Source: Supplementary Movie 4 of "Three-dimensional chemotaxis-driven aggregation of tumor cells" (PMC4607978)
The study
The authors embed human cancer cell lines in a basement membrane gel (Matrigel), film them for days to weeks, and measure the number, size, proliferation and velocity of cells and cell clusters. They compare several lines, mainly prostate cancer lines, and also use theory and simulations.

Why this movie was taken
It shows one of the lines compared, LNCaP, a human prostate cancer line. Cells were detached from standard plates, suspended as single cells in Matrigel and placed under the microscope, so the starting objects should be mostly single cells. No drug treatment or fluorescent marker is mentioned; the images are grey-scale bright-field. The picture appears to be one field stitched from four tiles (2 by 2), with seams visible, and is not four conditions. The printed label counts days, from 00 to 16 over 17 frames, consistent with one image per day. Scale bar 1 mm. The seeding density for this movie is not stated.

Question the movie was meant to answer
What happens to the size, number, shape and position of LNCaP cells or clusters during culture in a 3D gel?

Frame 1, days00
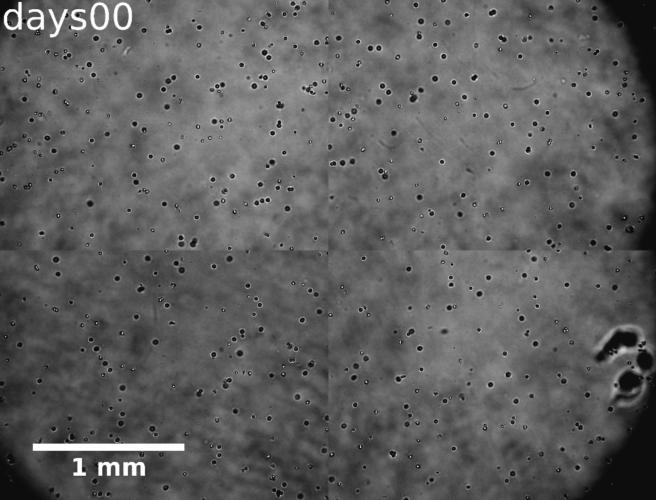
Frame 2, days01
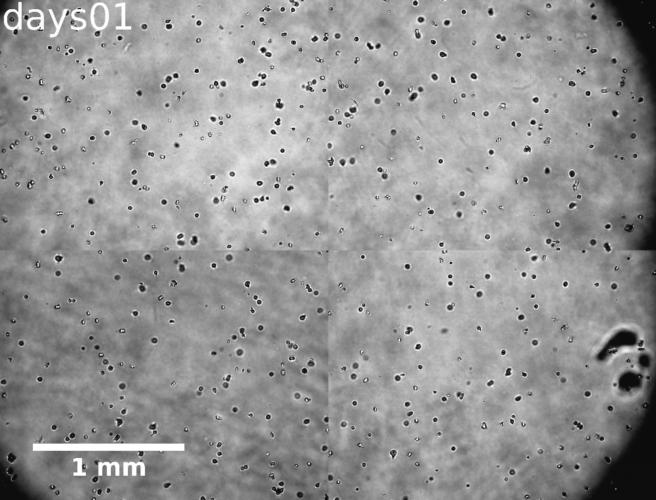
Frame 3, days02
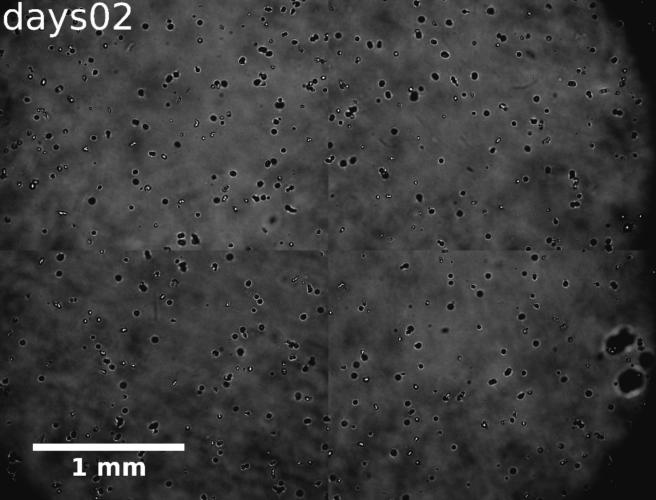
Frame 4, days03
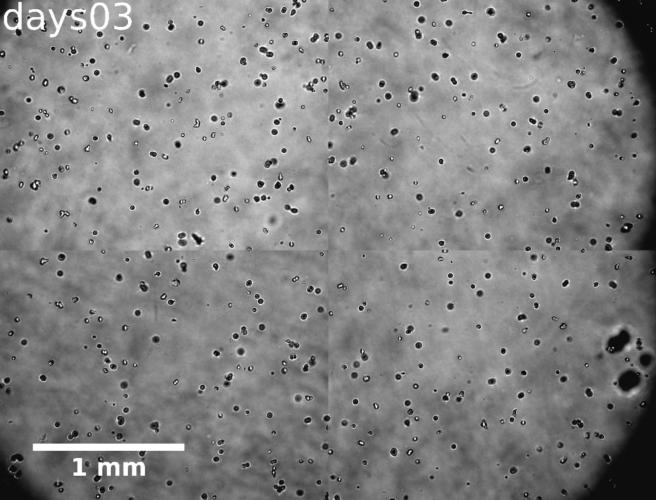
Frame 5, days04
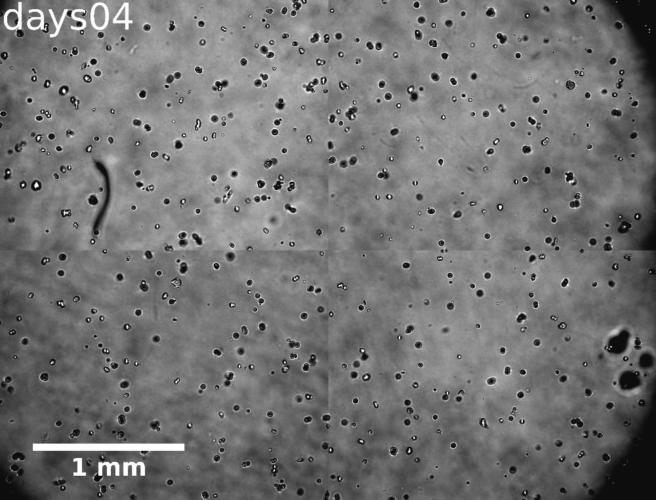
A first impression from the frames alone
Many winners come from refractile, off-focus founders, which raises the possibility that depth in the gel decides who grows. Seen: in the close-up, several bodies that were small, irregular and refractile in the first days become bright-centred by days 4-6 and then form some of the largest clusters, while many sharply focused dark round cells beside them hardly change. Exceptions exist: some dark founders also become very large and one bright body stalls. The notes say early appearance does not predict fate; the opposite should be tested, that it predicts fate in part because it encodes depth. Inference: cells at one depth may have better oxygen, nutrients or growth factors, or meet a stiffer boundary. Alternatively, refractile bodies may already be small multicellular clumps with a head start.

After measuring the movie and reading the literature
Early bright look does not predict big clusters
Some of the largest prostate cancer cell clusters did start as small bright-looking bodies, but in this one film such bodies were no more common among clusters that grew (10 of 24) than among bodies that did not (170 of 387), so the early look does not strongly predict growth; depth itself was never measured.

LNCaP cells seeded in Matrigel grow very unequally: by day 16 about thirty become large spheroids while several hundred bodies nearby hardly change. The first reader proposed that many winners began as refractile, off-focus bodies, and that depth in the gel might choose them. Depth cannot be measured here, as there is no z-stack; what can be tested is whether early look predicts winning.

Individual cases are as described. Winners 42, 30, 31, 15, 59, 34, 54 and 75 begin as small refractile bodies. But 43, 39, 65, 62, 14, 56, 67, 10, 38 and 18 begin as ordinary dark round cells.

The base rate was missing. Refractile bodies make up 10 of 24 traced winners and 170 of 387 others on day 3: odds ratio 0.91, p = 1.0, interval 0.40-2.1. Changing the cut-off or day, or counting every ambiguous winner as refractile, does not produce a link. Nor does a test needing no manual tracing: inside the later footprints of winners 17 of 49 day-3 bodies are refractile, outside 172 of 393. The null speaks only against a strong effect: power was 84% for an odds ratio of 3.5 but 35% for 2.

The impression has a likely source. The left edge holds more refractile bodies (40/69 vs 149/373) and more winners (8/59 vs 16/352, a cut chosen afterwards). Elsewhere in the field only 4 of 16 winners were refractile.

Some measurements go the other way. In LNCaP, refractile founders from days 1 and 3 show slightly more size-adjusted growth by day 10 (partial rho 0.16-0.18), and in DU145 raw growth ratios correlate weakly with refractility (0.13-0.24). But the LNCaP sign reverses from day 0 (-0.20), DU145 vanishes after adjusting for starting size, and PC3 runs negative from day 1. A small effect is not excluded.

Appearance may still encode depth: a body's class is stable (rho 0.81, days 3 to 6), and bright-field objects turn brighter or darker with focal plane. Some winners, such as 25 and 66, become bright-centred only as they enlarge, so a bright centre may also be a result of growth (inference). Day-3 area predicts winning (AUC 0.70), but this may be early growth; refractile bodies are smaller, not larger.

All four figures, the movie legends and SI Figure 2 report nothing on founder fate or depth. The proposed rule is not supported.

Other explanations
1. Depth decides growth (about 8% for a real effect in this movie). For: B is stable over days, as expected if it encodes axial position; weak positive adjusted growth at day 10 (partial 0.16-0.18). Against: 10/24 vs 170/387; sign reverses from day 0; depth never measured.
2. Size lead by day 3, from a clump or from early growth (about 60% that it contributes; compatible with the best explanation). For: day-3 area AUC 0.70, 0.84 by day 6. Against: day-0 area AUC 0.51, with only 13 winners linked, so a founder clump is not shown. Refractile bodies are smaller on day 3, not larger (rho -0.28), against the reader's clump version; cell number cannot be counted.
3. Lateral position (about 20%). For: 8/59 founders at the left edge won vs 16/352 elsewhere, p 0.013. Against: cut chosen after looking; winner nearest-neighbour distance not shorter than random (p 0.39).
4. Intrinsic differences between LNCaP cells: not testable in bright field; a default, no evidence here.

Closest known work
Nearest opened: PMC4607978 (source): same movie, no optical-class or founder-fate analysis.
PMC10987482 (opened by keyword): bright-field focal planes render objects darker or brighter; bead appearance used to infer focal offset. Same optical principle, no 3D growth.
PMC13081089 (opened by keyword): LNCaP in Matrigel sandwich culture; scaffold comparison, no founder tracking in passages read.
PMC5004916 (abstract only): lower oxygen slows spheroid growth; makes a depth effect plausible, does not test it.
PMC3024252 (abstract only): about 10% of PC3 cells form holoclones; intrinsic inequality.
Left as new: only a negative result, no strong link of early look to fate in one field. Seven searches found no paper on that link.

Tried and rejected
A check threshold segmentation was noisy and was replaced by peak detection. A check returned nothing (probably timed out) and was rerun as a check. Day 2 is dark and its contrast exaggerated, so day 3 was the main scoring day. Winner 16's bright founder merged with a neighbour in detection; added by hand in the sensitivity test. Edge winners 82, 5, 7, 29, 93, 94 and pre-existing body 50 left out of statistics. Forward tracking keeps only 53-79% of founders in LNCaP, 48-55% in DU145 and 22-45% in PC3, and may lose fast growers. Blind human scoring was not done.

